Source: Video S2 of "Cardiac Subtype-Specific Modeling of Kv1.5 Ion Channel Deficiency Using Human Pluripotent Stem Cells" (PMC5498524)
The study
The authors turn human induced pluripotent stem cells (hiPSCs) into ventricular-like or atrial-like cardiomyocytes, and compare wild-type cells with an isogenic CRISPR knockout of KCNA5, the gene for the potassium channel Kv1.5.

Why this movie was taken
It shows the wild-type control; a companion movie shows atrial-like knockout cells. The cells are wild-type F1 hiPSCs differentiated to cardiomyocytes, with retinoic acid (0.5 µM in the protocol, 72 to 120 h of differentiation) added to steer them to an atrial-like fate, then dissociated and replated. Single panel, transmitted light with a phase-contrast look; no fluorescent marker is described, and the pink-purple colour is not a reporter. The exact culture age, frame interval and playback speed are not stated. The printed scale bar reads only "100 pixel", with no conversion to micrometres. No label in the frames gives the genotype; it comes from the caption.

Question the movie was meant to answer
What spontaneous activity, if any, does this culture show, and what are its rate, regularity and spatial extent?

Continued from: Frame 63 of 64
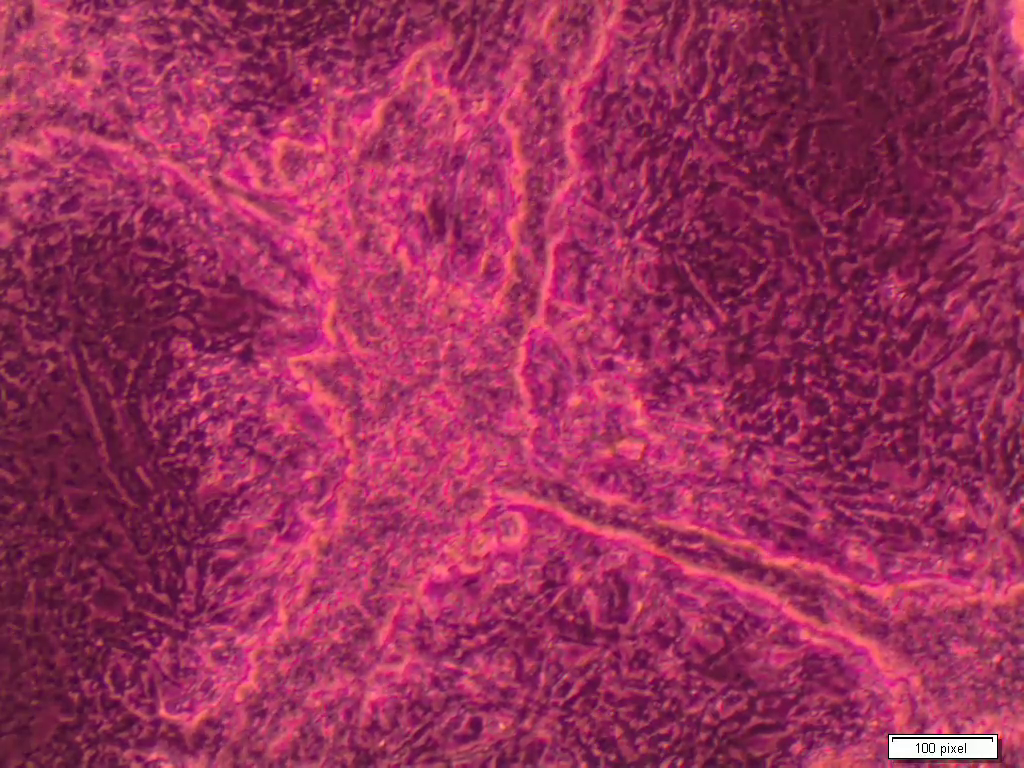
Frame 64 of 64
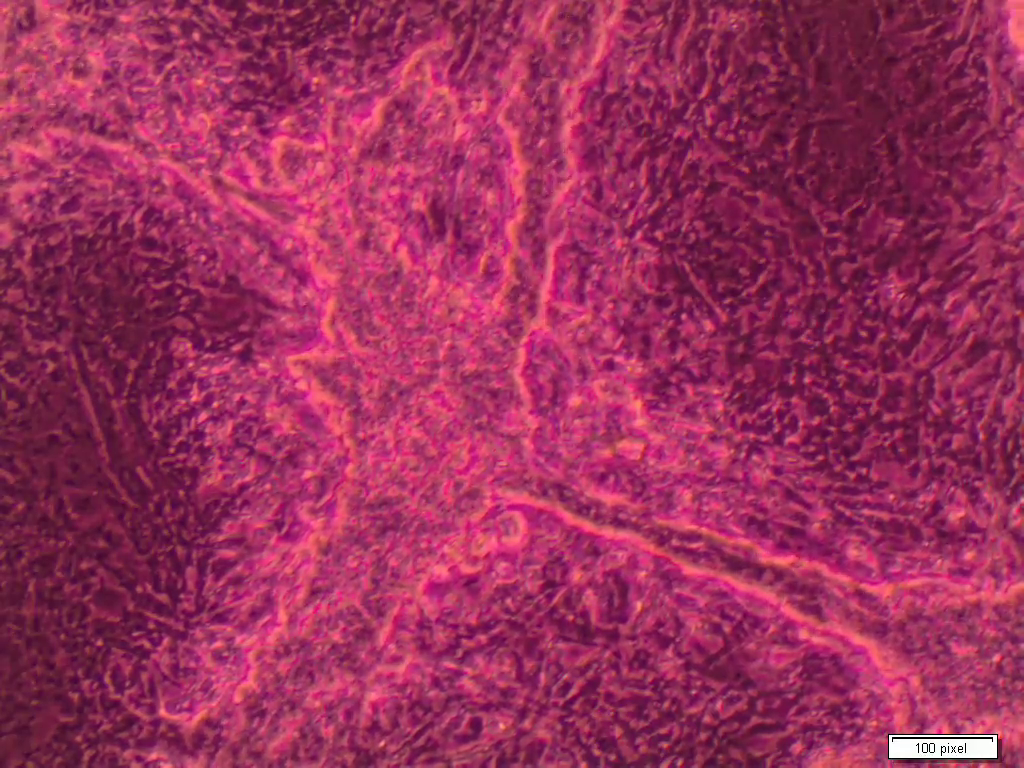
The tissue has all but finished relaxing and is probably back in diastole as the movie ends. The upper lobe, the left margin and the lower-right cord give up nearly all of the displacement they still held, leaving about a twentieth of the peak, while the waist, the rounded profile and the flanking sheets are at rest and no new inward pull begins. The recoil has died away smoothly, as after the earlier beats, which fits the last crossbridges letting go against a viscoelastic load.

With only four frames since the sixth onset, this stillness is the expected rest, during which pacemaking cells are probably starting the next drift to threshold. The recording closes with six twitches and no extra or dropped beat seen. A rate in beats per minute needs the frame interval, and any effect of Kv1.5 needs comparison with the knockout, ideally with electrical recordings.

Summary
Wild-type, retinoic acid-treated hiPSC-cardiomyocytes form a tissue that beats without a stimulus, in a thick central mass and in further thick tissue joined to it by cords. From other work, weak IK1 (PMC5618522) lets funny current and probably calcium release drift immature cells to threshold, gap junctions spread the action potential, and calcium entry triggers store release and crossbridge shortening; calcium clearance then permits relaxation. None of these steps is imaged directly.

The tissue rested through frame 5, then twitched six times, with movement first visible at frames 6, 17, 27, 39, 49 and 60. Each time the left margin and opposite waist drew together, by about 7 percent when the peak was caught, the upper lobe came down toward the centre, and the lower-right cord and the tissue at the end of the left cord slid outward, away from the mass. The tissue stayed clearly shortened for a little over two frames, about a fifth of each cycle, then recoiled smoothly to rest. The sheets stayed nearly still. The outline between beats matches frame 1, so contraction left no obvious lasting deformation.

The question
The movie answers this partly. Spontaneous contraction is clear: the tissue is shortened at frames 7, 17, 39 and 61 and at rest at frames 5, 16, 38 and 59. First-movement intervals are 11, 10, 12, 10 and 11 frames, averaging 10.8; timing each beat between frames narrows them to about 10.2 to 11.1. This is regular within sampling error, with no extra or dropped beat, but six beats cannot exclude small or rare irregularities. Beats per minute cannot be given without the frame interval. Visible shortening covers roughly two fifths of the field and includes at least three territories that contract in the same beat, while the sheets barely move. Electrical spread and pacemaker position are unresolved. Motion alone tests neither atrial identity nor Kv1.5 function. The companion knockout culture also twitches, about 19 to 20 frames apart, but with the frame intervals unstated and one culture of each, that difference cannot be read as an effect of Kv1.5.

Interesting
The lower arm of the mass moves first, then the waist, and the upper lobe last. This is clear at frames 6, 49 and 60, and in the third beat the lobe is still shortening at frame 29 while the arm and waist already relax. I am confident of the order, which corresponds to a lead of roughly 0.7 frame where the upstroke was caught partway. Its cause is open: excitation may enter from that side, or the lobe may be more heavily loaded, and contraction order need not follow electrical order in hiPSC-cardiomyocyte sheets (PMC7511828). Fast voltage mapping with traction measurements would test both.

The thick tissue contracts while the adjoining sheets barely move. The sheets may be stromal, uncoupled, or excited but too firmly anchored to shorten visibly. The motion difference is secure; its cause is not. Calcium or voltage imaging, followed by troponin and connexin staining, would separate these options.

The waist relaxes early, and the upper lobe, left margin and outer cord about half a frame to a frame later, in all six beats. I am fairly confident of this, and it need not mean two phases of relaxation in any one place. Later activation, slower calcium clearance or viscoelastic drag could cause it. Simultaneous calcium and high-speed motion imaging, with SERCA partially inhibited or substrate stiffness changed, could distinguish them.

